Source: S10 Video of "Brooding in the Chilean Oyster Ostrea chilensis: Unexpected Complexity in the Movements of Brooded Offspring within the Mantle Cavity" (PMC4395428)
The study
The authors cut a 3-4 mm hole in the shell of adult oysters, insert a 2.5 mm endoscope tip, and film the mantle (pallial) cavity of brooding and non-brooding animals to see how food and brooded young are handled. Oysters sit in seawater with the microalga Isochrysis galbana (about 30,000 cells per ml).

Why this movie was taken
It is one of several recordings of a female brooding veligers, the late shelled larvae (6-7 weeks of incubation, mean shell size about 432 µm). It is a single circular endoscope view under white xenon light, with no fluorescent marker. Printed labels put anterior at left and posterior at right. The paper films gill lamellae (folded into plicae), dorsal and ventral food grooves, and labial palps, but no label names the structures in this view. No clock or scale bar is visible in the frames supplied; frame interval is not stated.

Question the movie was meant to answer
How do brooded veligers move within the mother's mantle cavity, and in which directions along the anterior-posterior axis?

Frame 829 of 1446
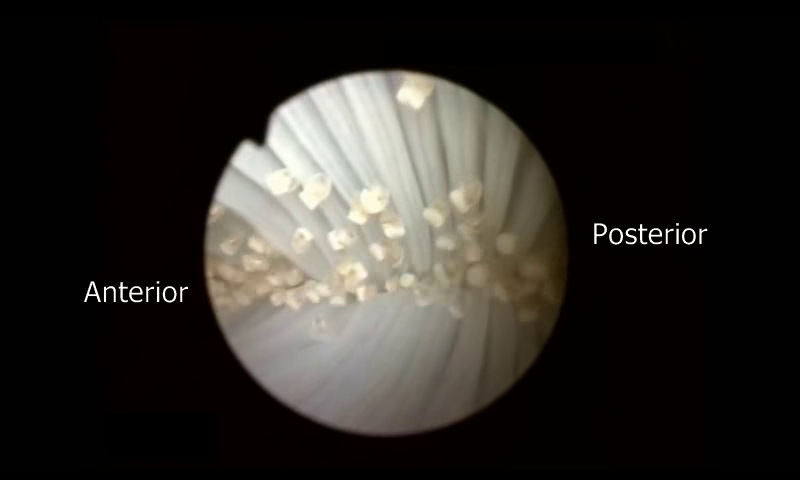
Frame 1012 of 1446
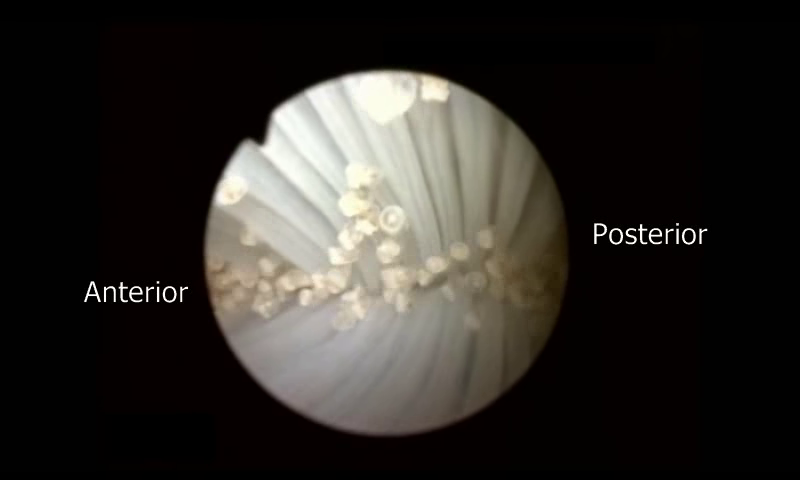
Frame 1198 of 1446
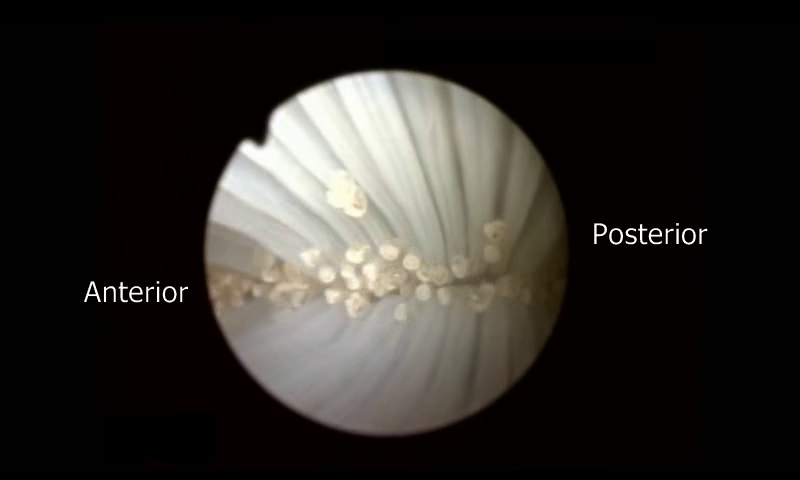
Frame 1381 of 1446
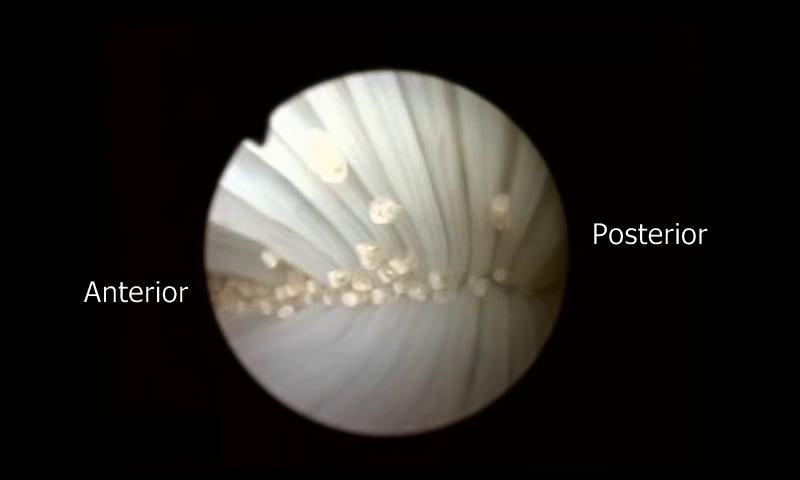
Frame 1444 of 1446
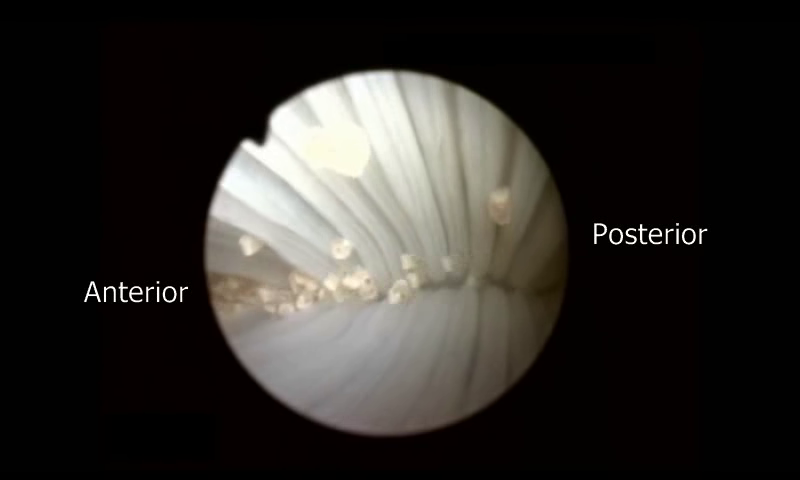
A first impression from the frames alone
An anteriorly moving veliger slows sharply as it descends toward the groove. Seen: one traceable larva crosses roughly two to three body widths anteriorly between 1361 and 1381. It covers about one more by 1402, then almost none by 1444, when it lies just above the groove. Its apparent size changes much less than its speed, so perspective alone is a poor explanation. The earlier posterior stream was also faster above the groove than in it. Inference: both phases may share a profile of fast water and slow tissue surface. That favours reversed water flow over groove cilia simply taking over. Groove larvae still advance at the end, so a near-stagnant layer may separate groove transport from the water above.

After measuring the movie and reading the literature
Drifting oyster larva halts suddenly beside the gill
Followed image by image, one brooded oyster larva moves in jerks across its mother's gill and halts within about one image of a fast move, so it gives no evidence that larvae slow steadily as they near the groove.

What could not be tested comes first. Whether the larva touches tissue needs depth, and whether it swims needs a visible velum; this view offers neither. Two measurements also weaken my first account. The small rebound at the halt appears in one tracking method but not in the other, so I withdraw it. And the halted larva creeps about 5 pixels posteriorly while the gill beside it hardly shifts, so it is not rigidly lodged.

What is seen is narrow: one of one hand-tracked veligers moves in jerks and then halts. Two methods agree. It takes steps of about 13 to 30 pixels per distinct image between near-stops, slows to 5-8, speeds up again while descending to 17, and then moves 3 pixels or less in most later images. Before the halt there is no fall in speed with height (rho +0.27, p = 0.35; +0.21, p = 0.48). The reader's smooth slowing comes from comparing four sparse frames. Gill drift is negligible, and apparent size falls only by about a fifth, so perspective is a poor explanation, as the reader said.

Do other larvae slow as they descend? Among 18 automatic tracks of anterior movers where this could be computed, nine lean one way and nine the other, with two significant each way. These tracks can jump between larvae, so they show no consistent profile rather than proving its absence. The claim that the earlier posterior stream was faster above the groove was not borne out either: median steps were 12.1 pixels in the groove band and 3.6 above it (same order in longer tracks). Chance matches and parked larvae make that weak. In S11 the embryo groove layer mostly runs anteriorly below posterior motion, which is not a stagnant layer.

Contact with tissue or mucus remains the likeliest cause of the halt, about even odds, because the larva overlies the pleated lamella where others also rest. The larva's own swimming or velar arrest is the main rival. A lull is less likely: neighbours' mean anterior drift did not change, although their median speed did fall from 3.4 to 2.4 pixels.

The source paper uses S10 only for posterior dispersal. It already reports anterior transport of veligers in the groove and on the lamella, and suggests a mixed ciliary and hydrodynamic drive (Figs 1, 4, 7-11). What is left as new is one larva's trace without a mechanism.

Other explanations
1) Veliger's own behaviour (swimming, velar closure, hovering), about 0.25. For: posterior creep against the mean drift and relative to the gill; the source reports late veligers swimming and rotating between palps; velar ciliary arrest is known in mollusc veligers; jerks do not track neighbours (rho 0.26, p 0.37). Against: no velum visible.

2) Fast water over a near-stagnant layer (first reader), about 0.1. For: it ends slow and low; two of 18 other tracks are significantly slower when lower. Against: nine of 18 go each way, two of 18 significantly the opposite; no trend in the target; band speeds are not higher above the groove.

3) Pulsed flow or lull, about 0.1. For: neighbours' median speed falls after the halt (3.4 to 2.4 px) and some groove larvae looked still around 1393-1411 (by eye). Against: their mean anterior drift is unchanged.

4) Motion along the line of sight, about 0.05. Size changes about 20%; can account only for part.

5) Repeated frames or drift: rejected.

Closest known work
Nearest: PMC4395428, the source (opened). Same: dorsal-groove transport, motion on the lamella, faster suspended motion, suggested mixed drive. Left over as new: only a step-by-step trace of one veliger halting in the later anterior phase of S10, with no demonstrated mechanism.

PMC5825078 (opened): endoscopic velocities of food particles in the ventral groove of two other bivalves; no larvae, no speed by height.

PMC7017327 (opened): review including velar ciliary arrest in mollusc veligers; not brooded larvae.

PMC3867405 (abstract opening only; not opened): swimming speed of Crepidula veligers.

Six searches of open titles and abstracts showed no height-resolved larval velocity in a bivalve mantle cavity.

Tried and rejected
A free-running blob tracker lost the larva around 1405; replaced by hand-seeded centroids and checked by an independent automatic track. The rebound was withdrawn because that track lacks it. Height-band speeds are kept only as weak evidence because of a 42% chance-match rate. The automatic survey of other anterior movers gave no consistent speed-height trend, and its park events are too uncertain to count as repeats. Rejected as causes: drift, repeated frames. Not converted to µm/s, because the true frame interval is unstated. S11 was sampled every fourth frame, so fast suspended embryos may be missed.

